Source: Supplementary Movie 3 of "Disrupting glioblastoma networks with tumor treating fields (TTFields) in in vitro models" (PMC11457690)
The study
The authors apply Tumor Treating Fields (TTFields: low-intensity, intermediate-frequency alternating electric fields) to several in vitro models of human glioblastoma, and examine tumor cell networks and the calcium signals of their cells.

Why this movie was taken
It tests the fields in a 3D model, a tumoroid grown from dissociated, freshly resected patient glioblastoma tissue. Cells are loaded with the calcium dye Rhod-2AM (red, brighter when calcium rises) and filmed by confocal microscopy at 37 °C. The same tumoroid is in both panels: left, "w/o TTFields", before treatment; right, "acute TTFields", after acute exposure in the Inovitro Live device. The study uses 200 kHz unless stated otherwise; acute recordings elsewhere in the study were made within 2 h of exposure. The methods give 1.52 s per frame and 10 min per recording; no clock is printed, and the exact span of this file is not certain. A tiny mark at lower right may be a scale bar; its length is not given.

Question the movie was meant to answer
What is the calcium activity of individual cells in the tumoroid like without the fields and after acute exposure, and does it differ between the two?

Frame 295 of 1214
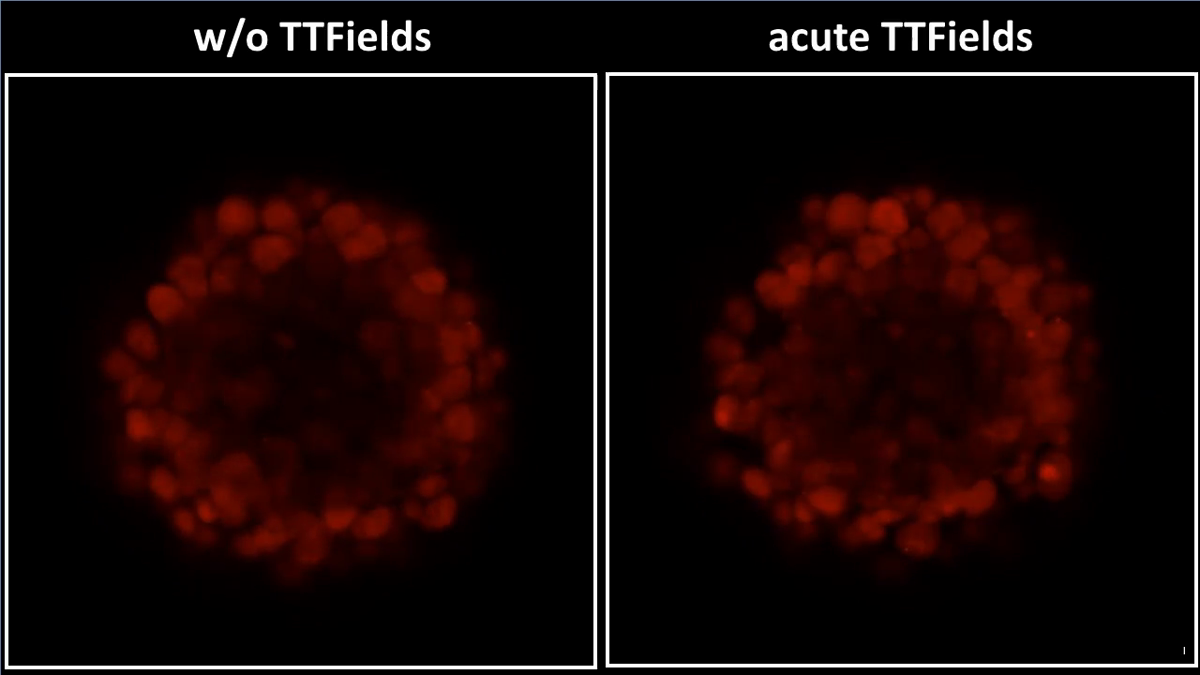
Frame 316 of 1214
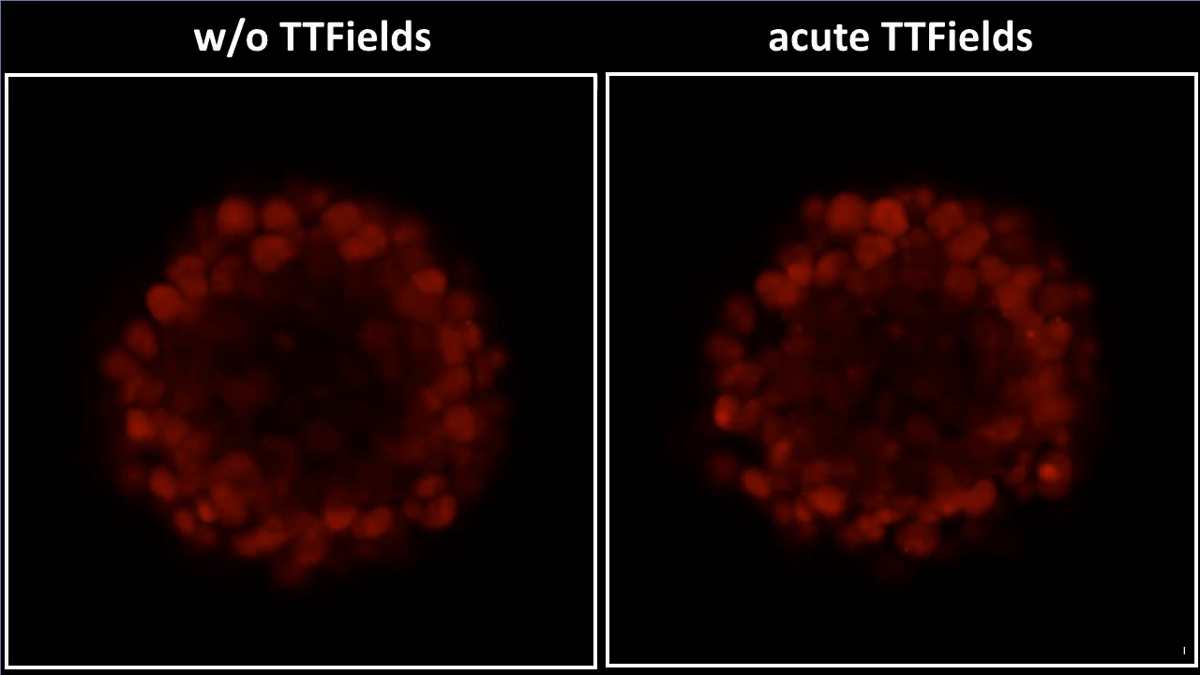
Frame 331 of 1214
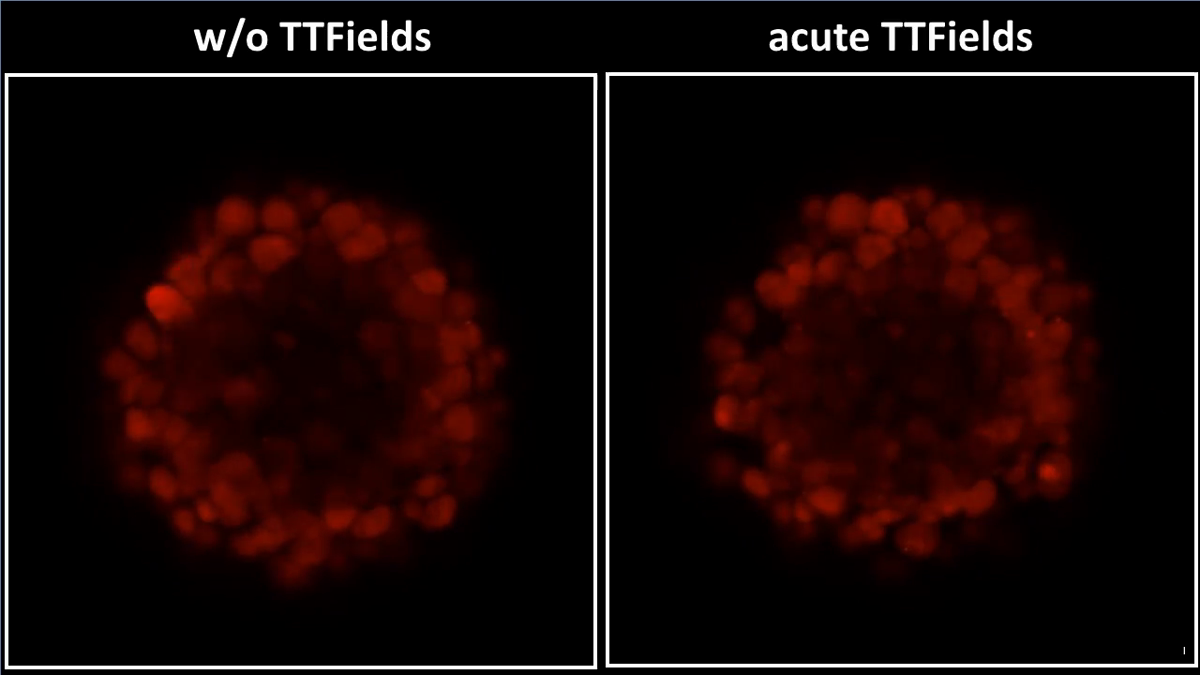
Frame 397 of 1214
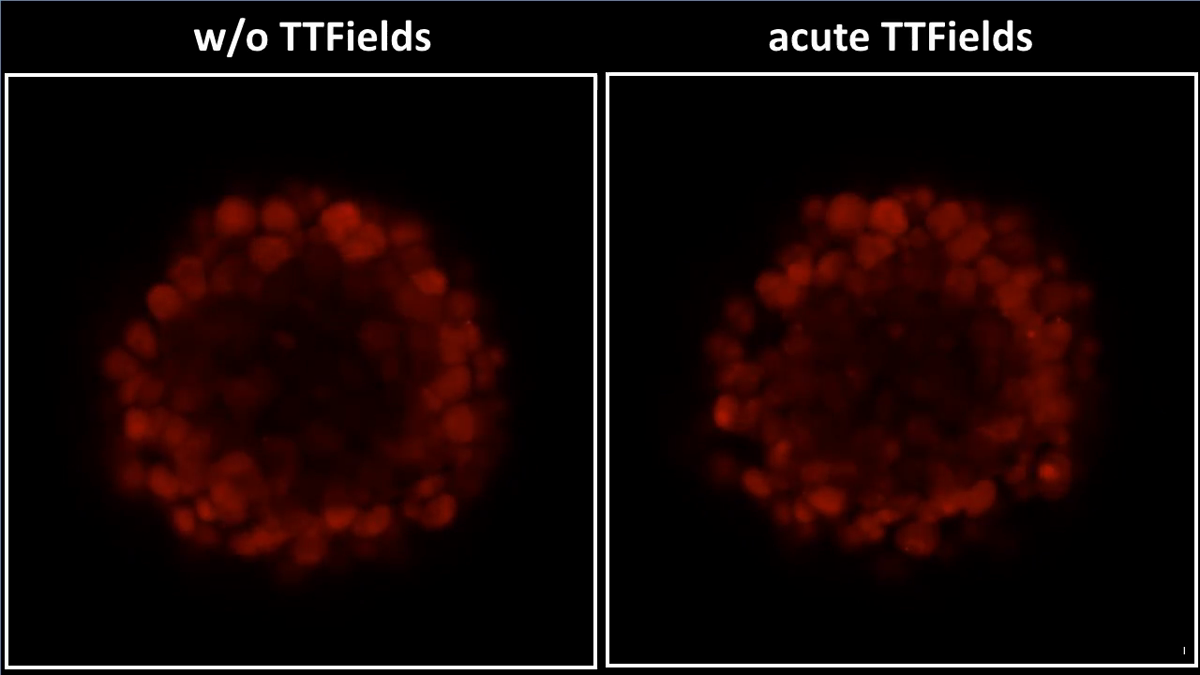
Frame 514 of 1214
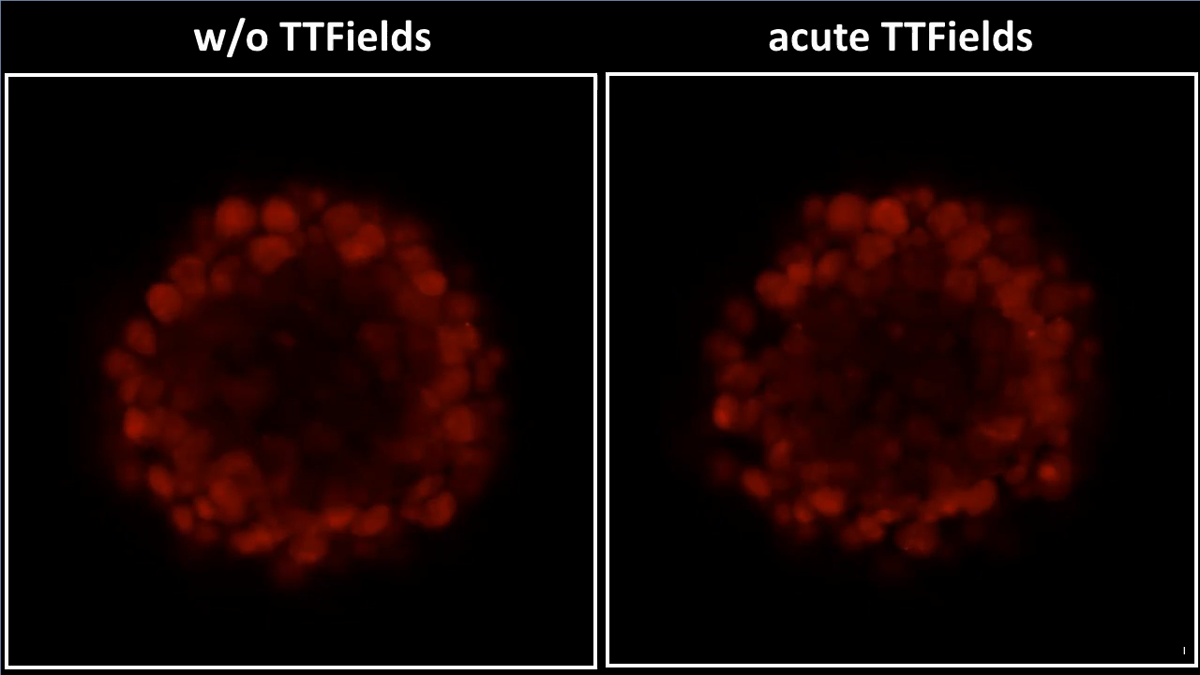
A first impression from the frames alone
The apparent follower cell fires once without its leader: three neighbouring oscillators rather than a simple relay. The notes stress that the outer cell leads its clockwise neighbour four times out of four. The clockwise cell also brightens around frame 231, near the start, with no clear outer-cell transient in the sampled frames before it. Its later bright phases (near 444, 631, 817 to 844, 991) are roughly 105 to 140 s apart. The outer cell is bright near 397, 604, 791 and 951, with gaps that appear to shorten, while the inner cell keeps about 80 s. Inference: neighbours may have their own clocks and be weakly phase-coupled, which would also give a constant order without a messenger crossing each time.

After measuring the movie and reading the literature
Tumour cell fires once without its "leader"
In one untreated brain-tumour ball, a cell that usually flashed 20-40 s after a nearby cell also flashed once (1 of its 5 flashes) while that cell was silent, so it does not strictly need it; whether it has its own clock, or the two influence each other, was not tested.

The tests that would settle this, silencing the outer cell or blocking gap junctions, cannot be run on a movie, and the statistical tests for coupling came out inconclusive. What remains is one counter-example to a simple relay.

Three neighbouring cells at the upper-right rim of one untreated tumoroid fire slow, repeated calcium transients. An earlier reading saw the outer cell lead its clockwise neighbour each time. The finding under test says the neighbour once fired alone, and infers weakly coupled separate clocks.

The observation holds for 1 of 5 clockwise events. Traces show four outer, five clockwise and six inner events. During the clockwise event near frame 229 the outer cell changes by 3 grey levels, against 38 to 66 around the other four, whatever the sampling radius. In later cycles the outer transient is near half height when the clockwise cell rises, so a similar outer event just before filming would have left a tail. None is seen. This event is also the smallest of the five and was already rising when filming began.

An obligatory relay from this outer cell is therefore unlikely. The interval after the leaderless event, 136 s, equals the next one, and the lag grows from about 20 to 39 s. An own clock is the simplest cause, but inferred: raw interval scatter predicts timing no better than a fixed lag does (8.6 against 8.5 s). A trigger outside the optical plane remains possible. Both cells speed up while activity rises in the tumoroid, so a shared influence may contribute.

Weak coupling is neither shown nor excluded. Independent oscillators reproduce such lags in 22-32% of simulations; shifting the real events gives 10-23%, or 43% if either cell might lead; cross-correlation gives p = 0.20. Pointing the other way, 1 of 5 near, rate-matched pairs is a constant follower against 3.9% expected, too few to judge, and near cells correlate more than far ones, with bleed-through a concern. The inner cell keeps about 80 s and no steady relation to either neighbour.

Fig. 4d colours these cells 4, 5 and 6 transients, agreeing with my counts, without discussing timing. By the paper's own rule the supposed follower is periodic and the supposed leader is not. Autonomous glioma cells are already described, as are independently paced cells within one tissue. The two other movies show flat cultures and cannot test this pair. What is new is one example, in one pair, in one tumoroid.

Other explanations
1) Obligatory relay from outer cell. For: order 4/4. Against: 1 of 5 events without it; lag doubles; implied speed is under 3 um/s at assumed pixel sizes of 0.3-0.8 um, below the authors' 4-25 um/s window. 10-12%.
2) Another trigger, out of plane or unrecognised, fires the clockwise cell at 209. For: single optical section. Against: no other cell within 122 px changed by more than 10 grey levels in frames 181-212. Cannot be excluded. 25%.
3) Spontaneous, but sometimes advanced by the outer cell (weak coupling). For: 1 of 5 near pairs against 3.9% expected; cells 32-50 px apart correlate above the shifted null in 52% (n = 31), 50-80 px in 25% (n = 69), beyond 200 px in 9%. Against: ROI overlap and bleed-through inflate near bins; no significance for this pair; phase concentration shows no clear near-far trend. 25-30%.
4) Shared slow drive: both cells speed up while detected events rise from 6 to 15-32 per 100 s. Explains shortening without exchange; cause (light, warming, slow activation) untested. 40% as a contributor.
5) Artefact (splice, focus, bleed-through). Against: change confined to one cell outline, small drift. Under 3%.

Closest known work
Nearest in glioma: PMC12766203 (passages opened): a few glioblastoma cells stay active under gap-junction block, read there as intrinsic autonomous transients. Same idea; it uses a drug and another model. 
PMC11457690 (opened): source; periodic cells said to drive others; counts of these very cells plotted; no leaderless follower described. 
PMC11269341 (passages opened): review; pacemaker-like glioma cells with rhythmic calcium whose signals are passed to the network. 
PMC9450890 (passages opened): cell types in fly gut paced independently in one epithelium; other tissue, between cell types. 
PMC10810605 (opened): islet commentary; intrinsic cell properties as well as gap junctions shape coordinated oscillation. 
The primary autonomous-rhythm report (source's reference 7) was not found by search and not opened. 
Left as new: only the single within-pair example, in a patient tumoroid, of a regular follower firing without its apparent leader.

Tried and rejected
Obligatory relay (1 of 5 events contradicts it). Outer event hidden just before filming (no tail). Inner cell as common leader (no steady phase). Phase-locking of the trio: not significant. Pair census as proof of coupling: 1 of 5 near, 1 of 29 middle, 2 of 29 far against nulls of 3.9, 1.7 and 1.9%, too few; the census missed the inner and lower-right cells (24 ROIs), so it is incomplete. Phase concentration by distance: no clear trend. Frames from 1084 excluded as a loop. The 844 hump not counted as a separate event.

